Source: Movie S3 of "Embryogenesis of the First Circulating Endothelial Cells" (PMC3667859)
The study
The authors make long time-lapse recordings of whole quail embryos cultured outside the egg, to study where labelled endothelial cells are and how they behave during early blood vessel formation and the first stages of blood flow.

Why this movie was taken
It is one of the wide-field recordings of a transgenic Tie1-H2B-YFP quail embryo, from stage HH10 (when heartbeat begins) to HH18. The YFP is fused to a histone, so each bright dot is a nucleus; the Tie1 promoter is active in endothelial and endocardial cells and also in early blood stem cells. Fluorescence only, in grey. Left: wide view, stitched from several fields and focal planes, seen from the ventral side, so the embryo's right is on the left. The white box is enlarged in the middle panel, and the box there is enlarged again on the right; the boxed area includes the site of the right vitelline artery. Circles and a chevron are marks added by the authors. One frame every 6.6 min; printed clock 0.0 to 35.0 h. Scale bars 100 µm.

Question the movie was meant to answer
How do Tie1-YFP cells behave over this period, at the scale of the whole embryo and of single nuclei?

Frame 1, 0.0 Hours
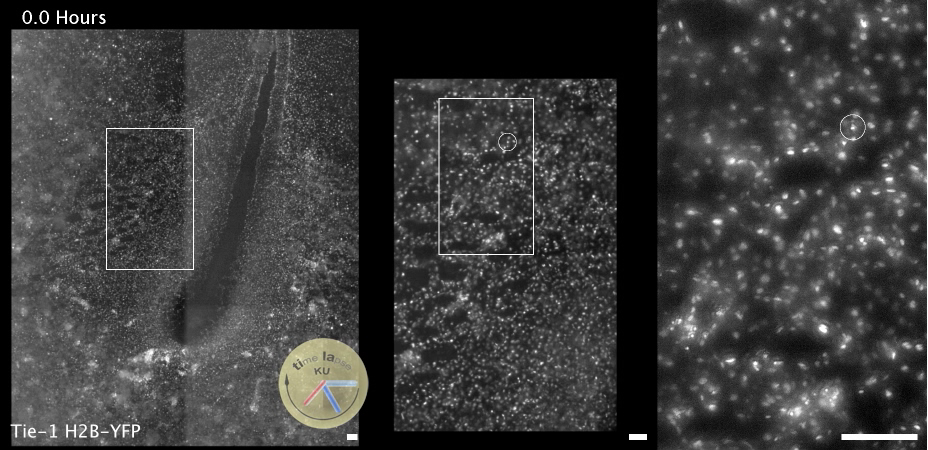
The system is an early quail vascular network being assembled before it has to carry much blood. Angioblasts arise in the mesoderm, including the splanchnic layer against the endoderm, and join into a polygonal mesh of endothelial tubes. Paired dorsal aortae form beside the midline, and extraembryonic blood islands supply the first blood cells. From other work, the heart starts beating near HH10, and flow later helps remodel this mesh into arteries and veins. The Tie1 reporter marks nuclei only, so vessel walls and lumens must be inferred from how nuclei are arranged, and endothelial and early blood cells cannot be told apart by signal alone. The recording asks how these cells move, divide and reorganise as the plexus gains a hierarchy.

At present the network is a primitive plexus. Tie1-positive nuclei are spread densely beside the axis, while the midline tissues form a nearly nucleus-free strip, edged anteriorly by rows of nuclei that are probably the forming aortae. In the enlargements, nuclei line up around dark avascular islands, as expected of cells in interconnected cords or small tubes. No wide trunk marks the future right vitelline artery. Bright clumps laterally and posteriorly are probably blood islands. The circled nucleus gives a single cell to follow.

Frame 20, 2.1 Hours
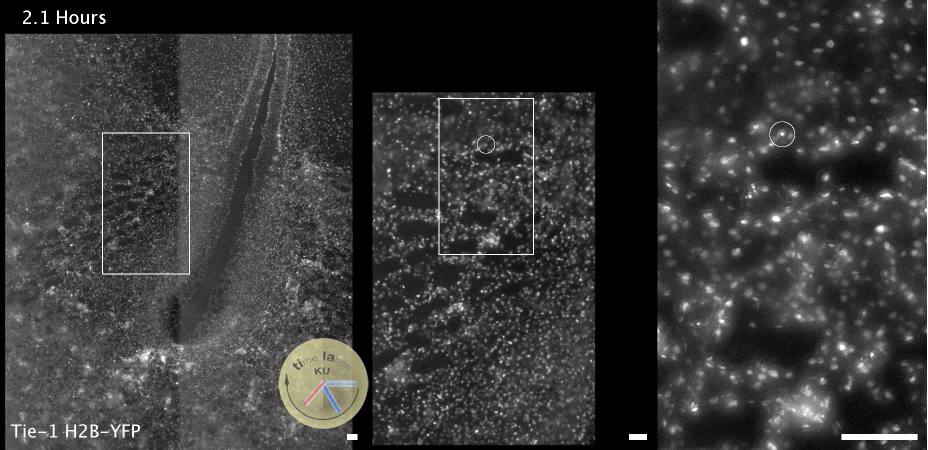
The vascular plexus is coarsening: Tie1-positive cells gather into thicker cords while the avascular islands between them open up. The island beside the circled cell stretches mainly along the medial–lateral direction, from a short gap to a long, sharply bordered one. The island posterior to it also deepens, and nuclei line the margins of both. Across the lateral plexus, cords and islands increasingly run toward and away from the axis. This probably reflects cells sliding and adhering along shared cords, plus stretch of the surrounding mesoderm; fusion of small islands could also contribute.

The circled nucleus travels along the island's anterior border, from its medial toward its lateral end, roughly 95 µm relative to nearby tissue. Its pace is uneven: it almost rests for some frames, then shifts about 10 µm in one 6.6-min step, averaging about 45 µm/h. Stop-and-go motility at widely varying rates is known for endothelial cells of the quail plexus [PMC2939056], so active migration fits, with tissue deformation a lesser contributor; free carriage by blood would be far faster. Near the midline, the nucleus-poor strip narrows, especially anteriorly, probably as the axis converges and lengthens, and the flanking rows become clearer. No vitelline trunk stands out yet.

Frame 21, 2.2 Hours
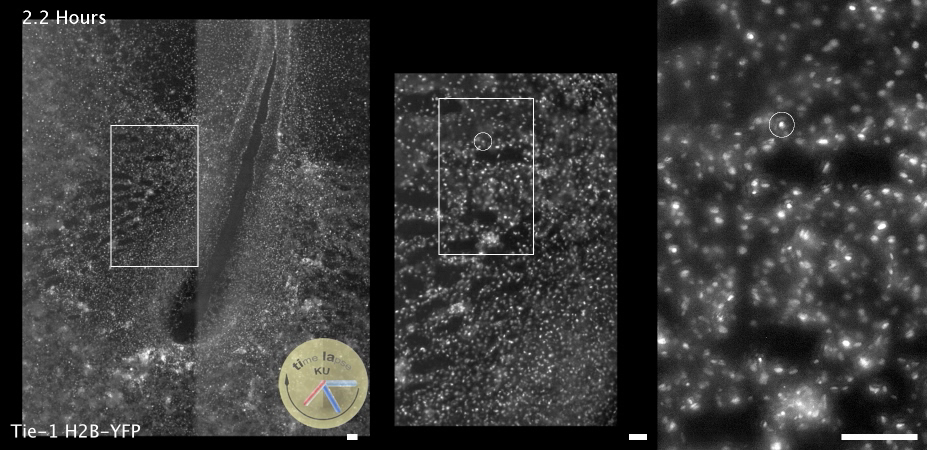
The plexus keeps its architecture over these roughly 7 minutes. The same cords and avascular islands, and the same dense cluster of nuclei posterior to the tracked cell, remain in place. The shift of the imaged area and its tile seam is repositioning, not tissue movement. Coarsening therefore takes hours and is barely visible in one frame interval.

The one local change is at the island beside the circled cell. An elongated Tie1-positive nucleus, which had already left the posterior border and entered the gap over the previous 10–15 minutes, now lies midway between the two borders and partly divides it. An endothelial cell is probably crossing the island from its posterior cord toward the anterior one, as bridging sprouts do in other avian plexuses; a slight focus change makes it sharper but does not explain its earlier positions. Later frames must show whether the bridge persists. The circled nucleus stays near the island's anterolateral corner and shifts only a few micrometres relative to its neighbours, consistent with slow cell movement and not with carriage by flow.

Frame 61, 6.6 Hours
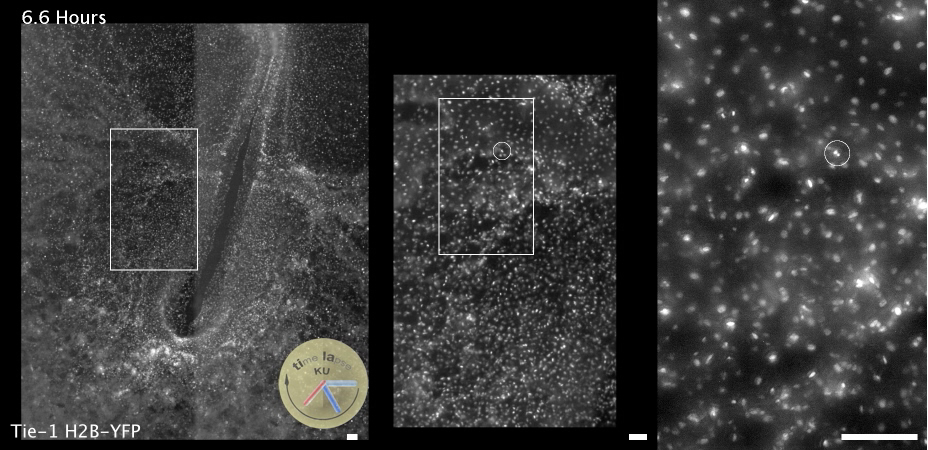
The plexus reverses its earlier coarsening and becomes more continuous, with Tie1-positive cells closing the avascular islands. The suspected bridge was real: nuclei persist across the island for hours and thicken the partition. The gaps stay dark and open until about 5 h; after that the medial half fades until only a small lateral remnant stays dark, while the posterior island also loses its sharp borders. Bridging, spreading or lumen expansion could each close these gaps. Posteriorly, the radial cords give way to evenly scattered nuclei.

Single cells move in bouts. The first circled nucleus pauses near 2.4–2.6 h, then covers about 140 µm laterally by 3.7 h, including one step of roughly 35 µm in 6.6 min, and leaves the lateral edge of the enlargement, where its mark ends. The circle that appears medially at 5.5 h marks another cell. It creeps laterally for nearly an hour, then advances almost 40 µm in one interval past a nearly stationary island. If each mark stays on one cell, these jumps (about 0.1 µm/s) are far faster than the surrounding wall cells move, yet much slower than free-flowing blood. A loosely attached endothelial or blood cell rolling or being nudged along a lumen fits best, although a burst of migration cannot be excluded.

On the embryo's left, a band of nuclei now runs laterally from the axis, with a fainter counterpart entering the boxed region. These may be early vitelline arterial routes, but no discrete trunk is resolved.

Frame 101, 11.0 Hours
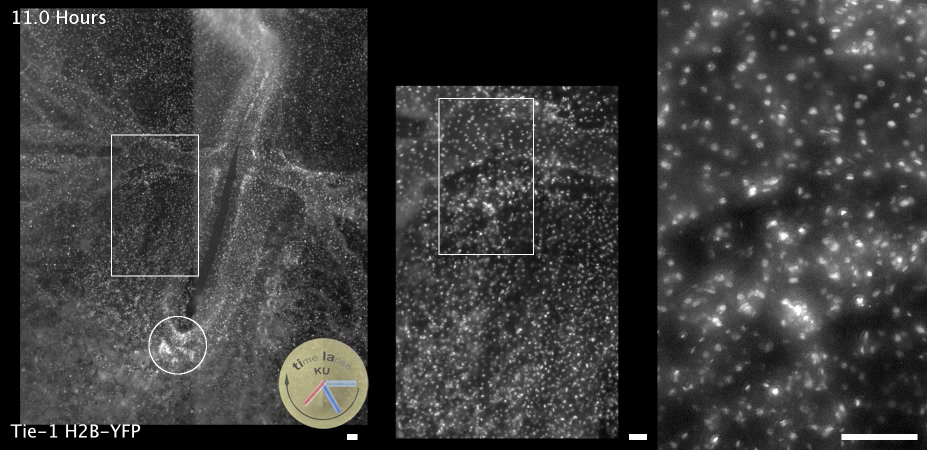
The plexus is now acquiring hierarchy, as Tie1-positive cells sort into broad routes separated by elongated avascular tissue. On the embryo's left, the lateral band condenses into a recognisable trunk that forks distally around dark gaps. This is probably the left vitelline artery, forming by fusion and enlargement of plexus channels, as described for quail vitelline arteries [PMC2939056]. Flow may favour these routes, but nuclei alone cannot show it.

The right side looks less consolidated, though radiating bands now cross its lateral plexus. The earlier island closure was temporary: from about 7.4 to 9.6 h, its remnant lengthens into an oblique medial–lateral cleft. Elongated nuclei align along its anterior margin, as expected of endothelium lining a vessel edge, while nuclei cluster posteriorly. Tissue tension or cell withdrawal could open this cleft.

At 6.8 h the circle is placed on a new, more medial nucleus after a frame without a mark. This cell lies almost still for half an hour, then moves laterally about 45–50 µm by 7.7 h, mostly in the last 20–30 minutes, so it repeats the pause-and-go, laterally directed pattern of the earlier marked cells. From 10.0 h another circle encloses bright Tie1-positive clumps just behind the axis; these clumps have been there since the start, and their endothelial or blood identity is uncertain.

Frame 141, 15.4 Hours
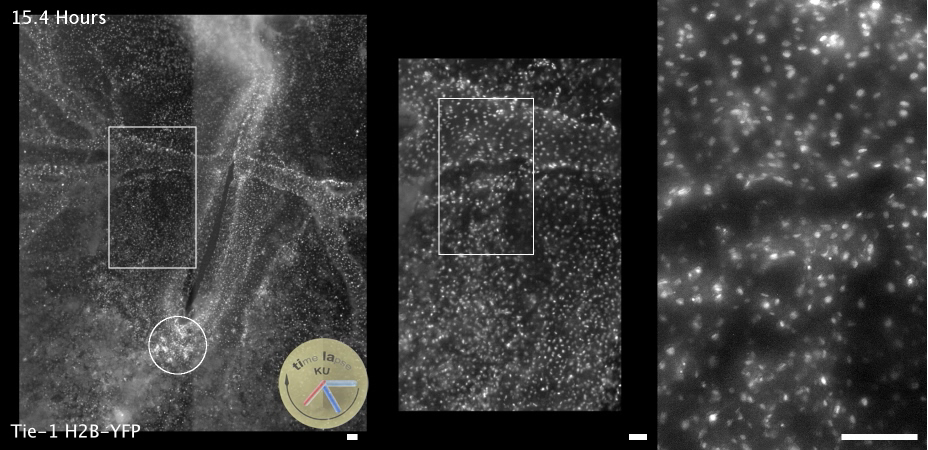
The right vitelline artery is emerging from the plexus as a broad, probably sheet-walled vessel beside a widening avascular cleft. From about 13 h both of its margins can be followed near the axis, roughly 200–225 µm apart, and by 15.4 h Tie1-positive nuclei mark a band out to the converging lateral channels, with denser rows along its anterior and posterior borders and fairly even spacing between them. The cleft now reads as the trunk's posterior limit. It extends medially until it crosses the enlarged region by about 14.0 h, then persists while aligned nuclei sharpen its anterior edge. In chick yolk sac, growing arteries disconnect from neighbouring plexus in a similar way; in mouse yolk sac, widening of the vitelline artery by directed migration and fusion needs the force of flow [PMC4138559]. Flow is a likely driver here too but cannot be seen.

Posterior to the cleft, the bright clumps disperse by about 13–14 h and the remaining cells narrow into a flat band parallel to it, probably by migrating or regrouping, though cell loss is possible. The left trunk and its branches also become better defined. The circled caudal cluster loosens into separate nuclei, suggesting its cells spread apart; division could contribute.

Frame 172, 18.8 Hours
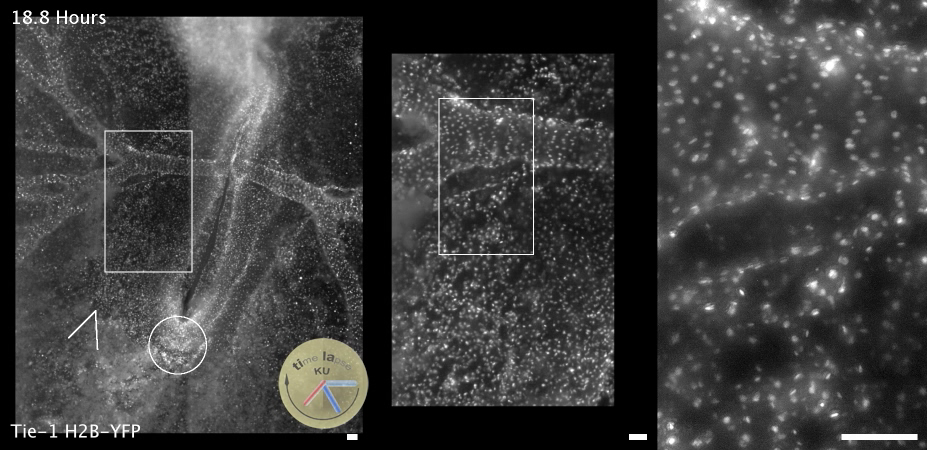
The right vitelline artery consolidates from a loose band into one broad trunk, its edges now almost as well defined as those of the left trunk. Its calibre near the axis begins to fall, from about 205 to 190 µm, so the vessel condenses as it forms. Tie1-positive nuclei line both margins, while the cells between stay evenly spread, as expected of a flat wall over a wide lumen. The posterior margin changes gradually from scalloped to smoother, with elongated nuclei along it. Laterally, an avascular wedge clears where the feeding branches meet.

Inside the trunk, one hazy cluster of nuclei tightens and a second appears near the posterior margin at about 17.7 h; both are compact spots by 18.8 h. They may be tissue pillars left from the plexus and thinning as channels fuse, though small blood cell groups would look similar.

Behind the cleft, scattered cells regroup from about 16.5 h into an oblique cord that approaches the trunk medially, so separation there is incomplete; the cord may become a side branch. The circled caudal cluster continues to disperse into finer, less clumped nuclei. The chevron that appears at 17.0 h repeats a fixed path pointing forward along the right posterior plexus, so it indicates a direction and follows no single cell; no clear stream of nuclei in that direction is resolved at this scale.

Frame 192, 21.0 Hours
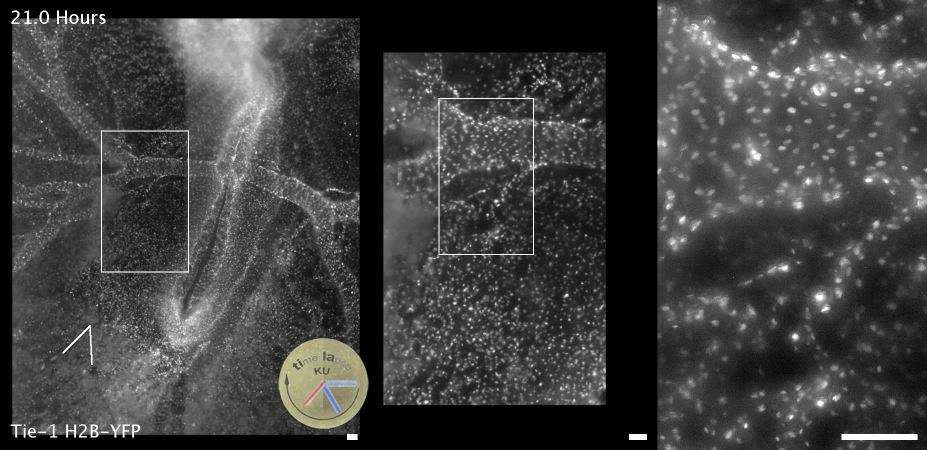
The right vitelline artery is remodelling its walls and junctions. Its anterior margin draws inward as Tie1-positive nuclei pack along it and the tissue beyond clears, narrowing the trunk by about 12% near the axis and about 20% where the enlargement shows it; compaction of the wall or tissue tension could do this, and flow remains unseen.

Of the compact clusters inside the trunk, the most posterior edges toward the posterior margin and by about 20.7 h spreads into that row. This fits a plexus remnant being absorbed into the wall, and its slow shift argues against free-floating blood cells. The central cluster persists, so clearing is incomplete.

Behind the cleft, the thin oblique cord breaks up to a short isolated spindle of cells, probably by regression or withdrawal. Earlier I suggested the cord might become a side branch; instead, a more medial double row of nuclei takes that role, joining the trunk where nuclei now curve around the cleft's medial end. Pruning and branch stabilisation thus proceed side by side. At the caudal end, Tie1-positive nuclei now rim the axis tip densely, while the dispersed cells of the formerly circled cluster lie just behind it.

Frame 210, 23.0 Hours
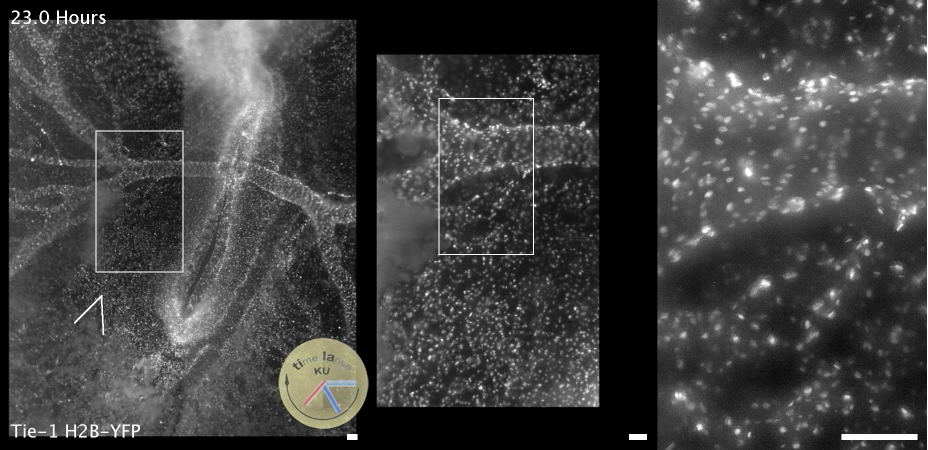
The right vitelline artery is losing its last visible posterior connection in this stretch, so pruning continues. The double row of Tie1-positive nuclei joining the trunk at the cleft's medial end narrows over the first hour to a thin, nearly single file that still reaches the margin. By 23.0 h it has parted, leaving a pointed spur of bright nuclei on the trunk and a gap of roughly 50 µm before the remaining cord. This ordered thinning and then separation suggests that the branch collapsed and its cells drew back toward each end. Falling flow often precedes such regression elsewhere, but tissue tension could also break it. My earlier reading of this branch as stabilising was therefore wrong.

The isolated spindle shortens into a compact clump, as expected of a detached remnant retracting. Inside the trunk, the anterior cluster is no longer distinct from the wall, while the central one persists. The trunk narrows slightly further, mainly from its anterior side.

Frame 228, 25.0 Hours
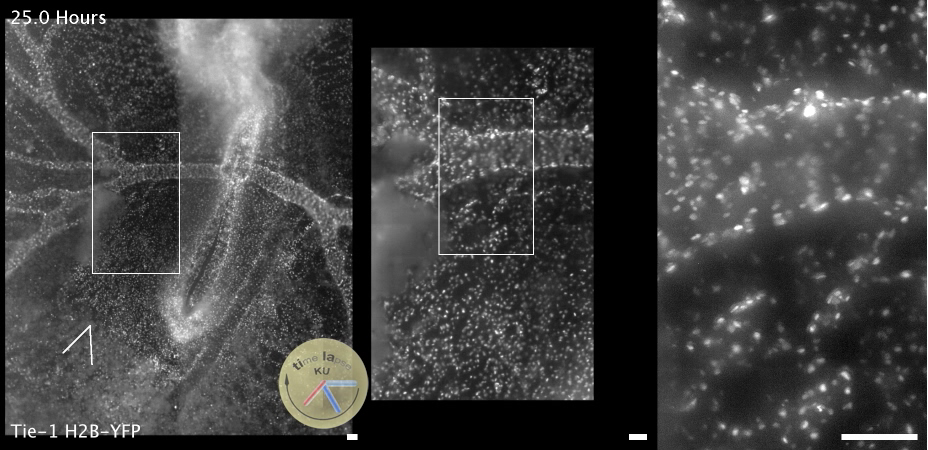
The right vitelline artery finishes separating from the plexus behind it in this stretch. The spur left by the broken branch shortens over the first half hour or so, and by about 24.0 h its Tie1-positive nuclei lie flush with the posterior margin, as expected if endothelial cells draw back into the parent wall. The remaining cord comes close but stays detached. The trunk meanwhile loses a further 7% or so of its width near the axis, to about 147 µm, again mainly from its anterior side.

Behind the cleft, scattered cells regroup into short, parallel oblique cords with clearer avascular spaces between them. The detached clump elongates again into a narrow row from about 24.3 h, so my reading of steady retraction was too simple; this remnant is still rearranging.

Within the trunk, the central cluster stretches by 24.6 h, then looks looser, perhaps a pillar being dismantled. At the anterior wall, gathering nuclei yield a very bright, rounded body by 24.6 h that persists at 25.0 h. Piled-up wall cells, dying cells with condensed chromatin, or an early blood-forming cluster could all produce it; nuclei alone cannot decide.

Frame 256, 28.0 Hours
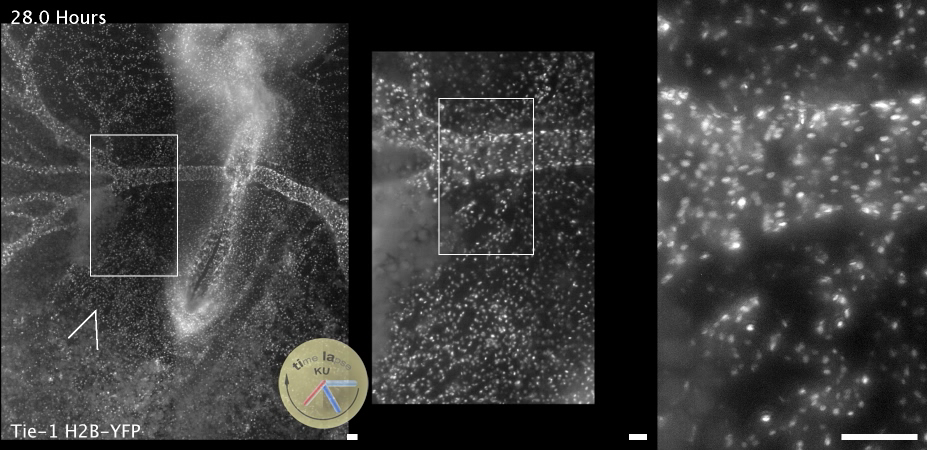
The right vitelline artery holds its calibre after the branch loss: its walls stay about 145 µm apart from 25.0 to 28.0 h, so the earlier narrowing has stalled. Remodelling is now mainly within the wall. The brilliant body on the anterior wall keeps a compact bright core until about 26.3 h, then breaks up into ordinary-looking nuclei by 26.5 h; it lasted about two hours, so it gives no support for a lasting blood-forming cluster. More nuclei become sharp across the trunk at 25.2 h, which is refocusing on its wall, not proliferation.

The central cluster was not dismantled, as I suggested. It shifts roughly 20 µm posteriorly and by 26.9–27.4 h shows nuclei ringing a small dark core, then appears compact again. That ring favours an endothelium-covered tissue pillar, and its slow shift argues against free blood cells.

Laterally, the posterior margin loosens from a smooth row into uneven clumps by 27.5–28.0 h, after an oblique row of nuclei appears just inside it. Endothelial cells may be reshaping the junction with a feeding branch. Behind the cleft, the short cords persist without visibly reconnecting.

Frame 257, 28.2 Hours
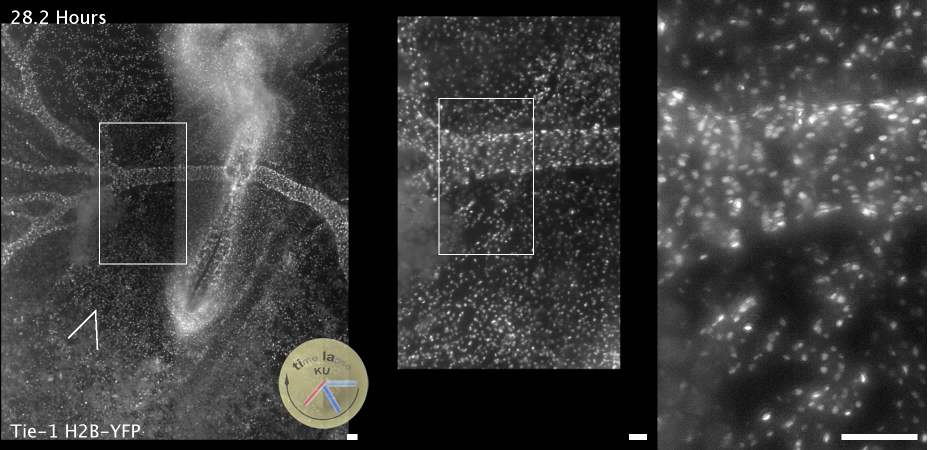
The right vitelline artery keeps its form over this single interval of about 7 minutes. Tie1-positive nuclei still outline both walls at about the same separation, and the clumped lateral part of the posterior margin persists without clearly opening into a side branch or smoothing over. Behind the cleft, the short oblique cords keep nearly the same cells in the same order, still detached from the trunk. The shift of the wider field is repositioning of the imaged area, because trunk, cords and surrounding plexus shift together.

About nine in ten nuclei stay within 6 µm of where their neighbours predict, both in the wall and in the isolated cords, as expected of endothelial cells held by junctions and matrix. Rearrangement is therefore slow, in line with the hours that earlier branch loss and cord regrouping took. One cell in the trunk wall stands out: its chromatin has brightened into a short compact bar lying across the vessel axis in both frames, probably a metaphase plate. Blood may well be flowing through the trunk at this stage, but nuclei that stay put in its wall cannot report it.

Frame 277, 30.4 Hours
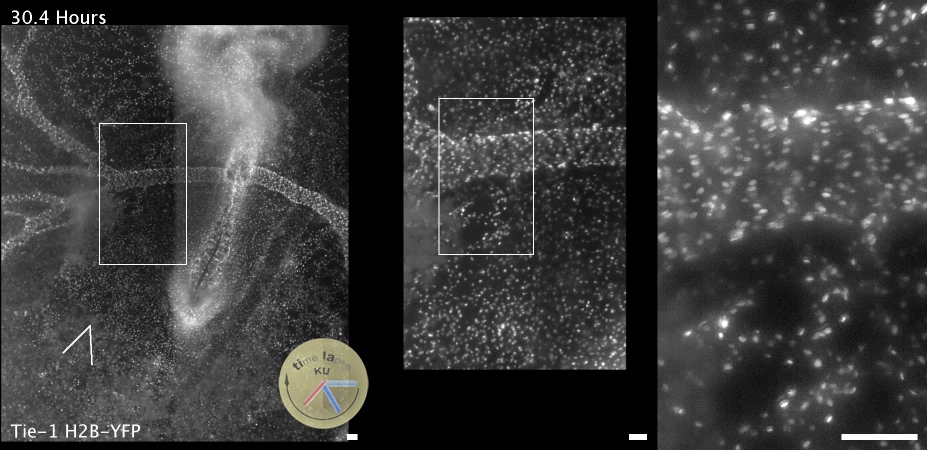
The right vitelline artery is evening out its wall without clearly changing calibre, and still adds cells to it. The wall cell with the bar of condensed chromatin divides: by 28.3 h the bar has split into two bright bodies about 15 µm apart along the vessel axis, which move further apart and fade to ordinary nuclei over the next 15–20 minutes, as daughters do after mitosis.

The clumps on the posterior margin stay compact until about 29.3 h. The more medial clump then draws out by 29.6 h along a nearly single-file row of Tie1-positive nuclei spanning the trunk. By 30.4 h both row and clump have largely dispersed, leaving a smoother margin and more evenly spread nuclei. Endothelial cells are probably intercalating into the wall as a crease or last plexus boundary resolves. The earlier loosening of this margin was therefore temporary and gave rise to no side branch there.

More medially, nuclei gather below the posterior margin from about 29.3 h, and by 30.4 h they form a small projection pointing toward the cord behind it. Sparse, faint nuclei lie in the narrowed gap, so the cord may be reconnecting, though neither junction nor lumen is resolved; wall relaxation is also possible. The lateral oblique cord meanwhile loosens into fewer, scattered nuclei, consistent with continued regression.

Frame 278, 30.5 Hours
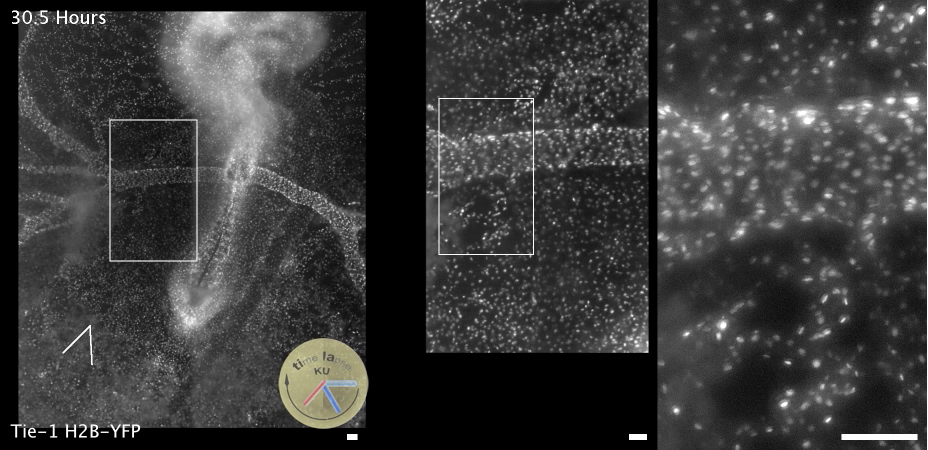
The right vitelline artery is essentially unchanged over this single frame interval, about 7 minutes. The large displacement is repositioning, since trunk, cords and surrounding plexus shift together. Tie1-positive nuclei outline both walls at the same separation, and recognisable wall clumps keep their places, as expected of endothelium held by junctions and matrix.

The small posterior projection persists, with its nuclei still pointing toward the cord behind the trunk. Neither the wall nor the cord clearly advances, and only sparse nuclei lie between them. Possible reconnection therefore remains unproven, and any bridging must be slower than this interval can show. The cord's nuclei look sharper and seem to ring a small dark core, which could be a short tube or a plexus loop, although slight refocusing may explain the clearer outline.

Further posteriorly, some nuclei are hard to match between frames. Loosely held blood cells might move that fast, but a focus change would look the same, so this is not evidence of flow.

